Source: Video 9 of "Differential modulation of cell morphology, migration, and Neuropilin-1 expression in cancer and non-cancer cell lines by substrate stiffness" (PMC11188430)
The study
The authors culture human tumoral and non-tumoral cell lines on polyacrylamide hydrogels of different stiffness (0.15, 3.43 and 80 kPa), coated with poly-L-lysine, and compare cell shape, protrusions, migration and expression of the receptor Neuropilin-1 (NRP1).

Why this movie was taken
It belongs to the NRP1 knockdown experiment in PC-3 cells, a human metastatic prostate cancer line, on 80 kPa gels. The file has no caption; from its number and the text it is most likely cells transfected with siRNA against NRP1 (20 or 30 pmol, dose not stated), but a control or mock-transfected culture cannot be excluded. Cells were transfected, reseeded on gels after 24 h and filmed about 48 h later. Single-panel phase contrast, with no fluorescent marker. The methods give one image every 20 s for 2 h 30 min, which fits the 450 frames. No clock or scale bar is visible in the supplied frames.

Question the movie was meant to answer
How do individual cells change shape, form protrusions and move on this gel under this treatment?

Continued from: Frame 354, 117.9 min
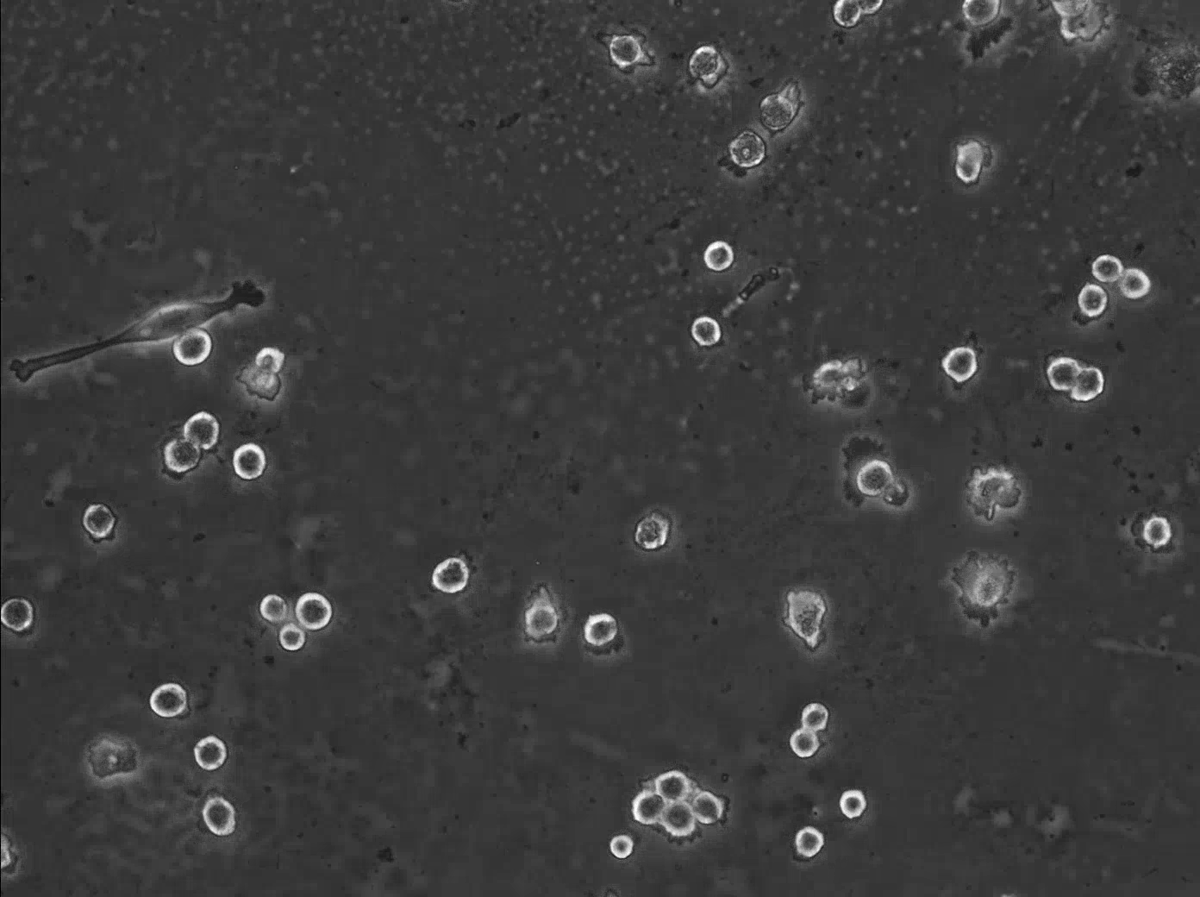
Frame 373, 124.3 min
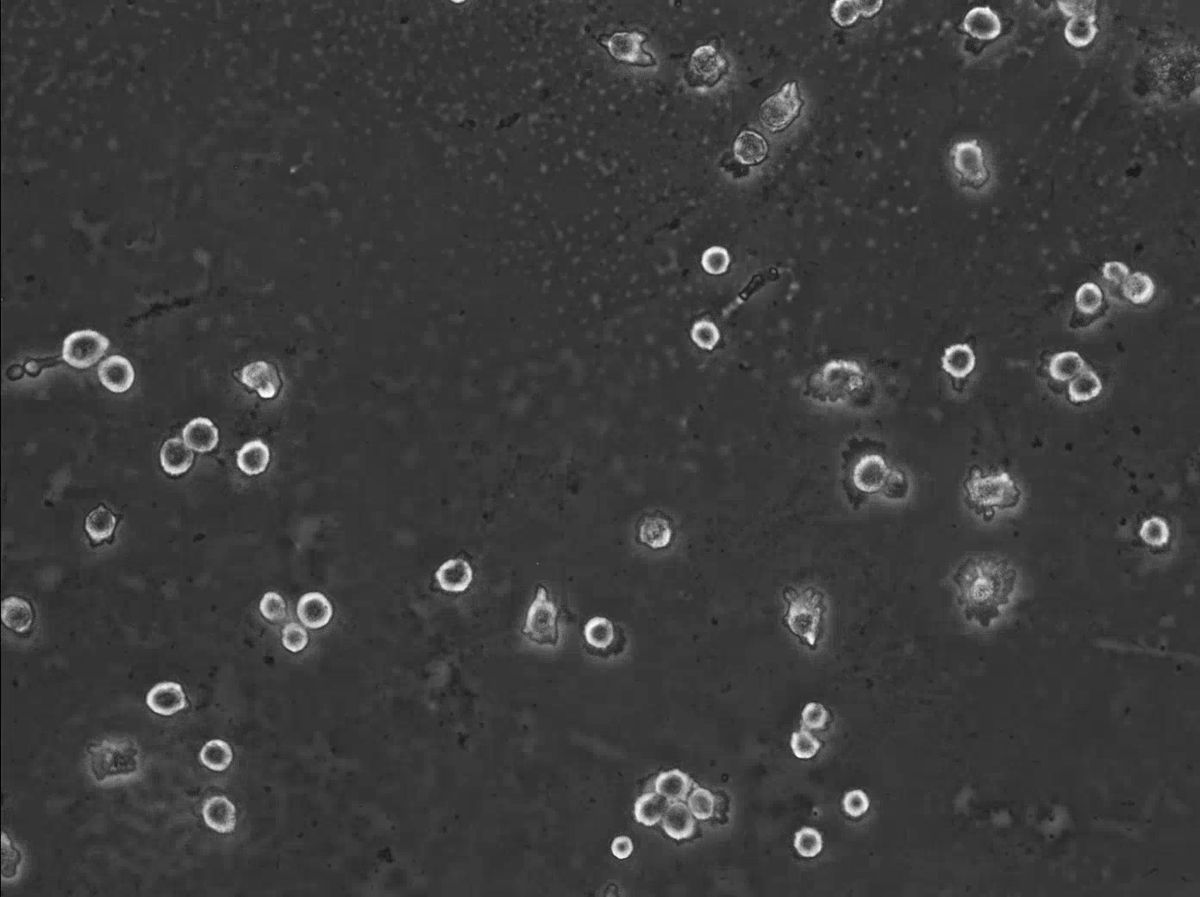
The largest spindle finally collapses. Its rebuilt forked pad narrows from about 120.6 min to thin strands that still hold at 121.6 min; 20 s later that end has let go and the body has recoiled most of the way to the opposite anchor, becoming thick and refractile. Adhesion failure under stored tension, followed by elastic and actomyosin recoil, fits this speed. A thin dark trail along its former path is probably membrane and adhesion material torn off and left on the gel. The quickly rebuilt anchor was therefore not durable, and the release-and-rebuild cycle ends here, at least for now.

The round neighbour jumps by about the same distance in the same 20 s, more than its own diameter, and stays in contact. That is far too fast for crawling, so it was probably pulled by cell–cell adhesion. The remaining process shortens and beads by 124.3 min, as a thin tube can when its cytoskeletal support fails.

Elsewhere, the first division's daughters, beside the spindle's old position, draw together into a compact two-lobed mass, while a cell in the upper central group draws out into a short spindle, so polarisation continues.

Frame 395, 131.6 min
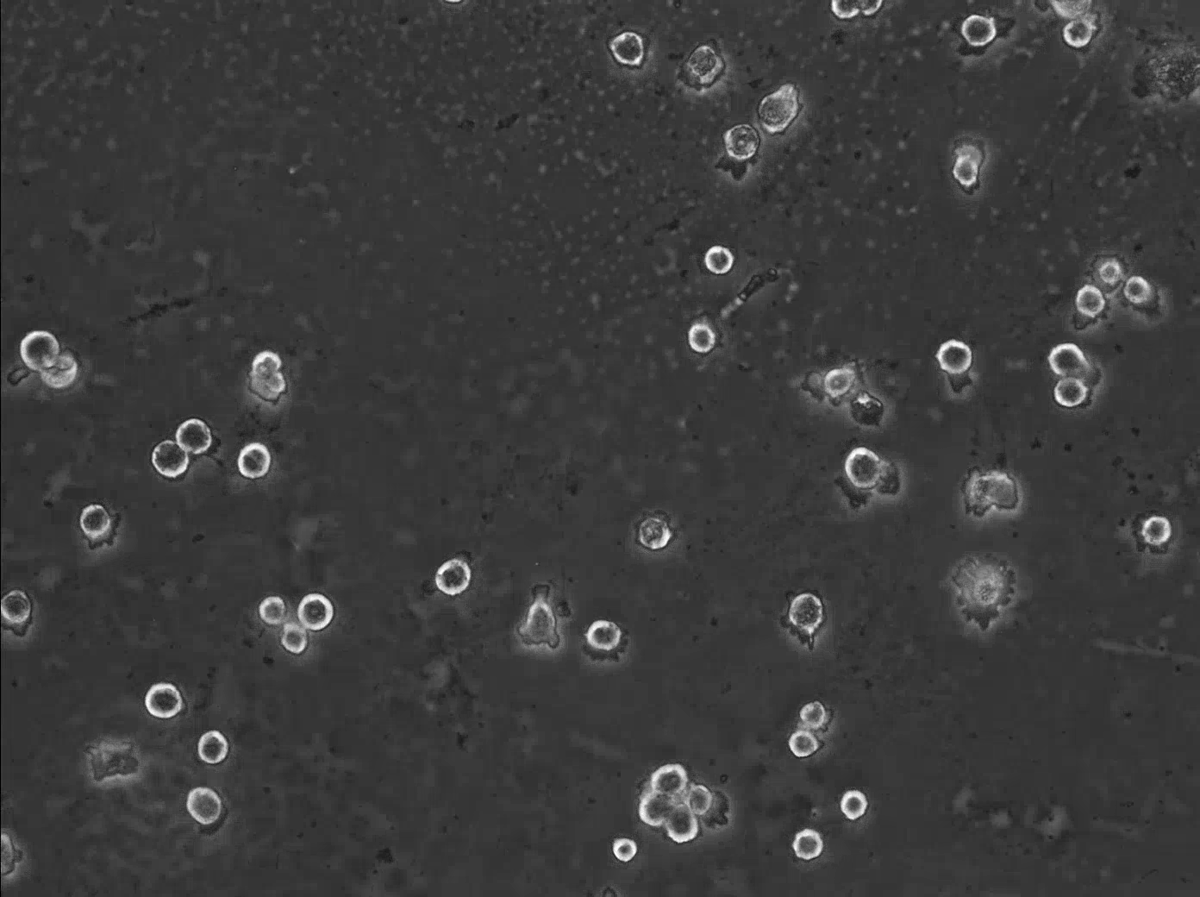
The collapsed largest spindle is still being reeled in, but slowly. Over about 7 min its body glides toward the one remaining anchor, while the beaded process between them shortens and is largely absorbed. After the fast elastic recoil, this pace fits sustained actomyosin contraction of a tether that still grips the gel. The round neighbour follows and partly overlaps it by 129.3 min, which supports towing by cell–cell adhesion, though it could also be pressing closer itself.

The short spindle at the top of the upper central group rounds by 125.6 min, so its polarity was brief. The spiky cell right of centre also gathers into a refractile body, keeping a skirt and short tail. In the upper-right trio, the second division's daughters finally come apart at about 125 min, some 50 min after cleavage. The daughter that had earlier grown a skirt flattens over about 125.6 to 128 min, then regains a small raised centre, while its sister starts its own skirt by about 131 min.

The flat cell below and left of that trio gathers into a compact body by 128 min and comes clear of a dark, thin, round patch with a bright granule. A patch of this kind has lain beside the cell since the start of the film, so neither division nor fragmentation is needed; it is probably a flattened dying cell or cell remnant stuck to it.

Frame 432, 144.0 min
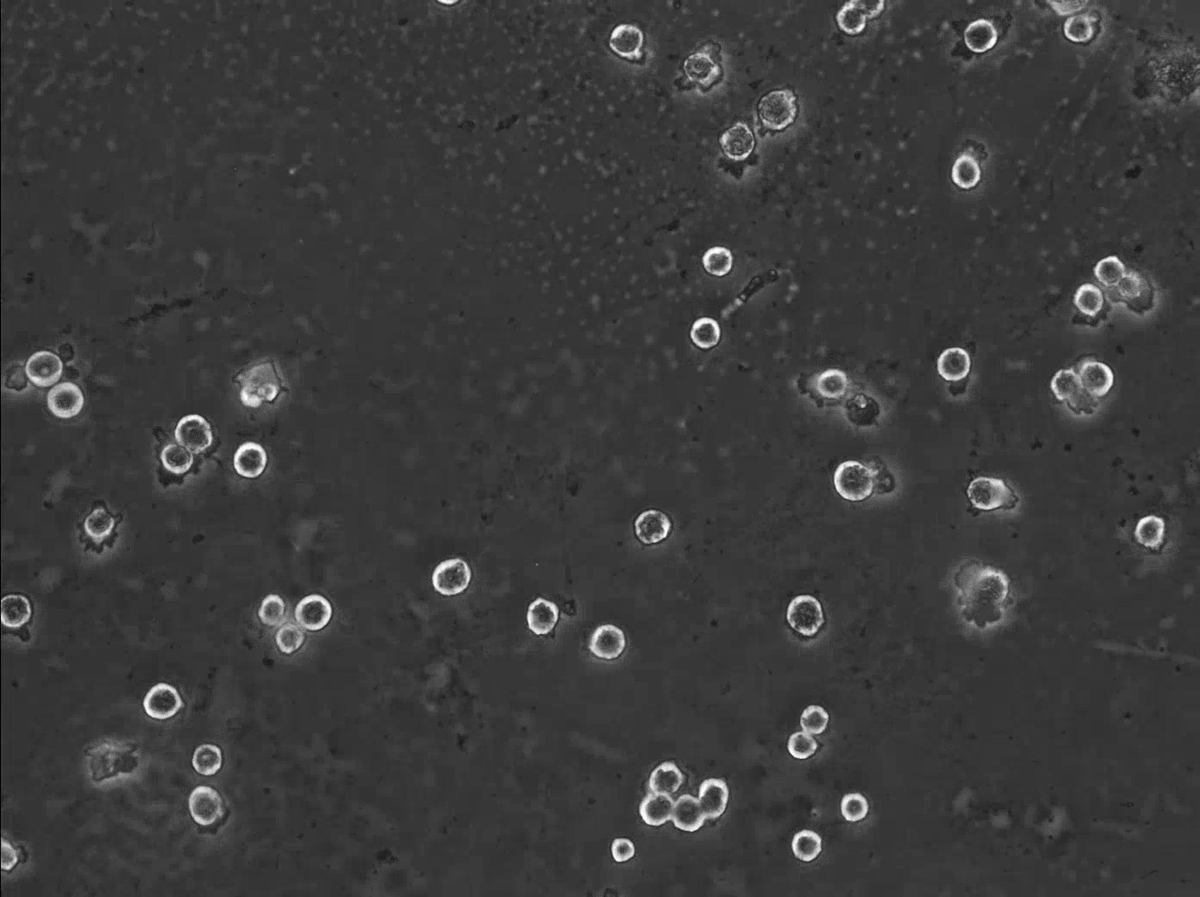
Loss of spread area dominates this interval, with both fast and slow routes to roundness. The wedge-shaped cell in the lower central group holds its form through 137.6 min but is a small sphere by 140.0 min, and the broad, lobed cell on the right collapses over the same two minutes, fitting adhesion release under tension. The lower-right disc instead raises its centre from about 133.6 min while keeping its skirt, then partly reflattens by 144.0 min, so contraction there is reversible.

The collapsed largest spindle and its neighbour stop overlapping and become two touching spheres by 137.6 min. They remain separate cells, and rounding has reduced their contact. In the bottom cluster, one cell withdraws its dark pad and the group opens into a chain, so substrate grip and compact packing are lost together.

Spreading continues locally: the lower cell of the left touching pair builds a scalloped skirt, and in the upper-right trio the second division's later daughter flattens while the earlier one rounds again. Above the left pair, the first division's round daughter shifts around the rim of its flat sister, so their contact is mobile; smaller lobes beside them could be blebs.

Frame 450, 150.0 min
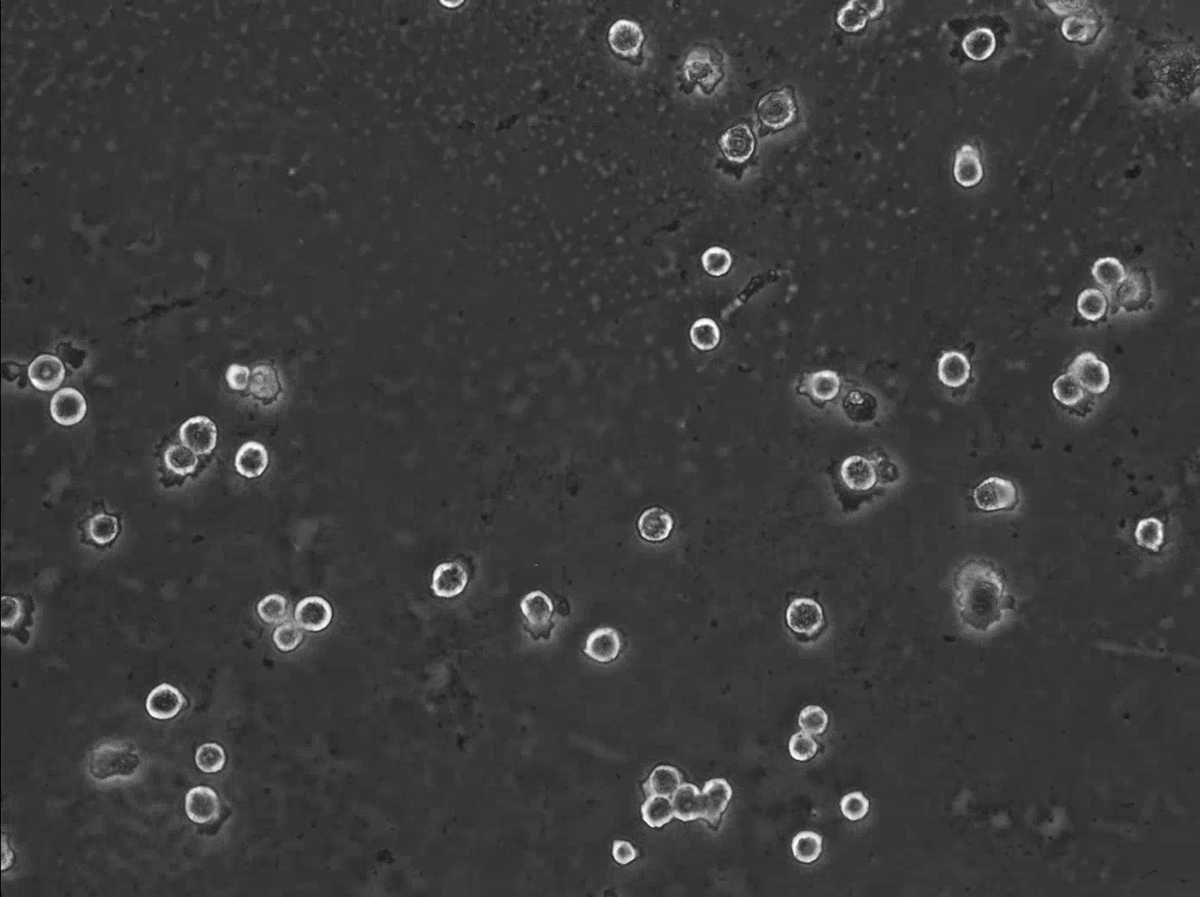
Spreading partly recovers in these last minutes, but through small skirts rather than lasting polarity. The lower-right disc loses its raised centre by about 147 min and flattens again, confirming that its contractions are reversible. A round cell above it and to its left extends a dark, lobed lamella late in the interval, while the left-edge cell and a lower central cell add ragged margins, as actin-driven protrusion would produce. The body of the second division's later daughter also flattens, more than 70 min after cleavage. In contrast, a single cell above that trio withdraws its pad by about 145 min and shows only a blunt bulge at 150 min.

Above the left touching pair, the first division's round daughter moves to its flat sister's side by 146 min and stays there, so these two probably still differ in spreading more than 100 min after cleavage.

Most cells end round, with little displacement: protrusion works, but stable grip is rare. Without a control, this cannot be assigned to NRP1 loss.

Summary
These PC-3 cells set their shape by balancing actin-driven protrusion and substrate grip against actomyosin contraction. These molecular roles are inferred from known cell mechanics; in HeLa cells, partial loss of grip itself triggers contractile rounding [PMC10165398]. At 0.0 min, round cells mixed with a minority of stretched spindles. From the first two minutes, spindles lost one end and recoiled within about a minute, while other cells gathered in gradually (24–32 min). Spreading took minutes and was often reversed, as in the lower-right disc, which repeatedly raised and flattened its centre.

Two large cells, already round when filming began, divided at about 43–44 and 70–73 min, so some roundness was mitotic. In each pair, one daughter respread first, about 22 and 30 min after cleavage, while its sister stayed round. The largest spindle kept one anchor while its forked end released and regrew at about 67–78 min and again at 97–109 min. It collapsed between 121.6 and 121.9 min, and its body was then slowly pulled toward the remaining anchor. By 150.0 min most cells were round, some with small ragged skirts, and no long spindle remained. Protrusion persisted, but durable, polarised grip was rare.

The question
The movie answers partly. Cells change shape by cycling between round, skirted and briefly elongated forms, shown by comparing 0.0, 63.8, 117.9 and 150.0 min. They protrude as ruffled pads, fans and scalloped lamellae (5.3, 24.4 and 63.8 min), but few last. Most cells stay near their starting places: 18 cells followed without a break from 10.7 min to the end finished a median of about a third of a round-cell diameter away, and none more than about 1.5. This sample favours isolated cells that stay put. The largest jumps are recoil or apparent towing, as at 121.9 min. The movie cannot show what NRP1 does: the treatment is uncertain, NRP1 is not reported, and the companion films carry no captions, so none serves as a matched control.

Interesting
1. Sister cells regain grip at different times. In the first pair, one daughter was flat by about 72 min while the other probably stayed round to 150.0 min, although overlap from about 93 min blurs the tracking. In the second, one daughter grew a skirt at 103 min and lost it, flattened again at 126–128 min, then rounded while its sister flattened by 146 min. This change of lead argues against a fixed inherited difference alone; fluctuating adhesion or neighbour contact could contribute. Confidence is moderate, with two divisions. Test: track many sister pairs with labelled paxillin.

2. The collapsing spindle left a thin trail, still present at 150.0 min, probably torn membrane and adhesion material. Its round neighbour jumped more than its own diameter in the same 20 s, suggesting cell–cell adhesion. The trail and joint movement are clear, the composition and the link less so. Test: membrane and integrin labels, plus cadherin blockade.

3. The population lost its elongated cells, several within the first minutes, yet the total area covered by cells stayed within about 10% of its starting value, so long axes were lost more than spread area. Some spindles also lose ends in the first 5–18 min of two companion films, in one of which other cells then flatten, so disturbance at the start of filming could contribute, as could treatment or weak poly-L-lysine grip. The trend is fairly sure, the cause unknown. Test: matched control siRNA, a settling period before filming, and fibronectin-coated gels.

